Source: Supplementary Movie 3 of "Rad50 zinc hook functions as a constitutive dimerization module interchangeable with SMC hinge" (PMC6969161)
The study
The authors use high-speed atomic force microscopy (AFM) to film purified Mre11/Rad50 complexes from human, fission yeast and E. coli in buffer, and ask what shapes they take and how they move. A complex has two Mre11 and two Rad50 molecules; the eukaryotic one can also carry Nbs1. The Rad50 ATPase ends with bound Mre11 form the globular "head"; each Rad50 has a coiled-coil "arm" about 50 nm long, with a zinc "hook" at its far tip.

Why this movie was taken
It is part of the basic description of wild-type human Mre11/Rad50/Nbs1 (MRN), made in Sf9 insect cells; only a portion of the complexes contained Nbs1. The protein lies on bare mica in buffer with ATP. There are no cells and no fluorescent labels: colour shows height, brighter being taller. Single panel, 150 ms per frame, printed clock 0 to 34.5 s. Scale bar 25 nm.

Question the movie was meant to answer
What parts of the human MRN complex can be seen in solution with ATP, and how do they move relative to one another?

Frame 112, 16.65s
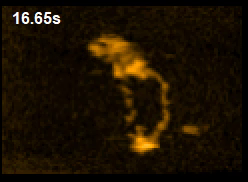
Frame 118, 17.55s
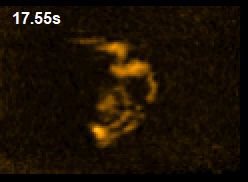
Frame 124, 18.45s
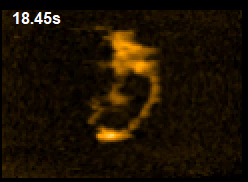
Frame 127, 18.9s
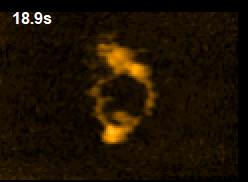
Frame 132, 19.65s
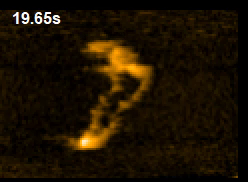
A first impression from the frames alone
The bare hook end captures a tall protein, carries it for about 5.4 s and loses it without unhooking. Seen: the tips are bare until 16.2 s with a patch waiting beside them. At 16.35 s the patch is gone and a tall body caps the tips. It follows the roughly 20 nm swing at 17.55 s, so it is not stuck to mica, and at 18.45-19.65 s it is as tall as or taller than the head lobes. It is gone by 21.9 s while the arms still meet. Known: joining hooks to each other is the described hook function; the background mentions no protein cargo there. Inference: the hook apex offers a reversible binding site for another protein, perhaps free Mre11, Nbs1 or a Rad50 fragment. One event in one molecule, and identity is unknown.

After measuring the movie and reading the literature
Repair-protein hook end briefly carries another body
In one filmed human MRN complex, the joined tips of its two long arms gain a tall body in a single frame, carry it across the surface for about 5.4 seconds and lose it with the tips still meeting; what the body is, and whether it binds the hook specifically, cannot be told.

What is missing comes first. There is one long event in one molecule; the body's identity, its specificity for the hook and its need for an intact hook could not be tested with these movies.

What is seen is clear. The Rad50 arms of this human MRN complex meet at the zinc hook, normally a thin, low point. From 16.35 to 21.75 s a compact tall body caps the tips in 37 of 37 consecutive frames. Its peak has a median of 416 colour units against 188 for the bare tip in 66 reference frames, and tip volume rises from about 25k to 85k. It is taller than the right head lobe in 25 of 37 frames. Single bare frames can come close (frame 4, 288, against a weakest episode frame of 290), so the evidence is the unbroken run and the volume, not one threshold. Head brightness stays flat.

The body is not fixed to the mica: it travels 27 nm with the tips in 0.6 s while the window hardly shifts. At 21.9 s it is gone and the arms still converge. Other tip contacts were brief: one frame at 13.5 s, about three near 29.7-30.0 s.

The best reading is that a separate body was attached and then lost (~85%). That it was the patch wandering on the left is inferred: the patch was ~30 nm away in the last frame before capture, and its median volume (34k) is below the gain (~59k).

Specificity is not supported. Outside the episode, free bodies came within 6 nm of the hook in 17 frames and of the arms in 9, with no long retention at either, and one patch touched the outer arm at frame 219. A sticky contaminant is about as likely as a true partner. The preparation is mainly Rad50 and Mre11 with little Nbs1, so a loose subunit is plausible. The complex's own second tethered globule is not excluded.

None of the five other movies opened shows a clear repeat. S1, S5 and S6 have low tips in every frame measured but almost no free bodies; S2 and S4 were only sampled by eye.

The paper uses this movie for globules at the head (Fig. 1e, Supp. Fig. 1d); no cargo at the hook appears in what was read. The nearest paper opened is condensin, whose own heads touch the hinge reversibly. A separate body carried by a Rad50 hook was not found in print. It is a lead for a dwell-time experiment with tagged subunits and the hook mutant.

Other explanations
1. Non-specific sticking of a contaminant or aggregate to the arm end: ~45%, a sub-case of the best explanation. For: one long event in one molecule, bodies of several sizes, many hook approaches without capture. Against: the long retention and both brief contacts are at the tip, but encounters are few.
2. The complex's own globule (presumed Nbs1) on a long linker reaching from head to hook: ~15%, also a body attached at the tip. For: the authors report linkers over 20 nm; the left patch stays 28-78 nm from the head, though the search region limits this; frame 180 shows a faint one-frame strand from a patch to the upper arm. Against: a head globule is visible simultaneously in frames 104-109 and no linker to the hook body is seen; but the authors report up to two globules per complex, so a second is not excluded.
3. Hook domain stood up or arm ends bunched: ~8%. For: raised coiled coil looks taller; arm length was not measured. Against: volume more than triples, a ~10 nm body is resolved beside or beyond the tip (frames 135, 145), loss is abrupt.
4. A second Rad50 complex joined at the hook: ~4%. Against: no second pair of arms; small loops inside the ring at frames 125-128 are unexplained.
5. Particle fixed to mica: ~1%. Against: 27 nm travel.
6. Display, feedback or splice artefact: ~2%. Against: head unchanged, no duplicates, 37 consecutive frames.

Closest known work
PMC4785793 (opened, passages read) is the nearest: high-speed AFM of condensin Smc2-Smc4. Same: a globular partner engages the apex of a coiled-coil dimer reversibly. Differs: the partner is the molecule's own ATPase head, the apex is a globular hinge, and it is condensin. Left as new: a seemingly separate body at the apex of Rad50, moving with it; one event, identity unknown.
PMC6969161 (source, opened in parts): same molecule and movie; globules at the head only, apex globule only as the engineered hinge.
Not opened, abstract openings only: PMC5093744 and PMC9569753 (very stable zinc-bridged Rad50 hook homodimer); PMC12446458 (cryo-EM of human MRN with NBS1 around the MRE11 dimer); PMC12313344 (condensin hinge and DNA search by AFM).
The search covers only open PubMed Central titles and abstracts, five queries.

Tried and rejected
Rejected: display rescaling and splicing; mica-fixed particle; hook standing up (less likely, arm length not measured); own head globule moving (less likely).
Inconclusive or against the reading: the cargo gain (~59k) exceeds the left patch median (34k), so identity with it is not supported by volume, though ranges overlap and fast patches are under-sampled; 12 of 37 frames are not taller than the head lobe; frame 4 (288) nearly reaches the weakest episode frame (290); hook 17 against arm 9 approach frames shows no specificity; one-frame contact of a patch with the outer arm near the head at frame 219, so touching is not confined to the tip.
Failed method: the automatic lowest-point tip tracker lost the tip in some frames (111, 116), so the episode was re-tracked as the brightest peak below the head. Colours were not converted to nm, as the movie has no height bar.

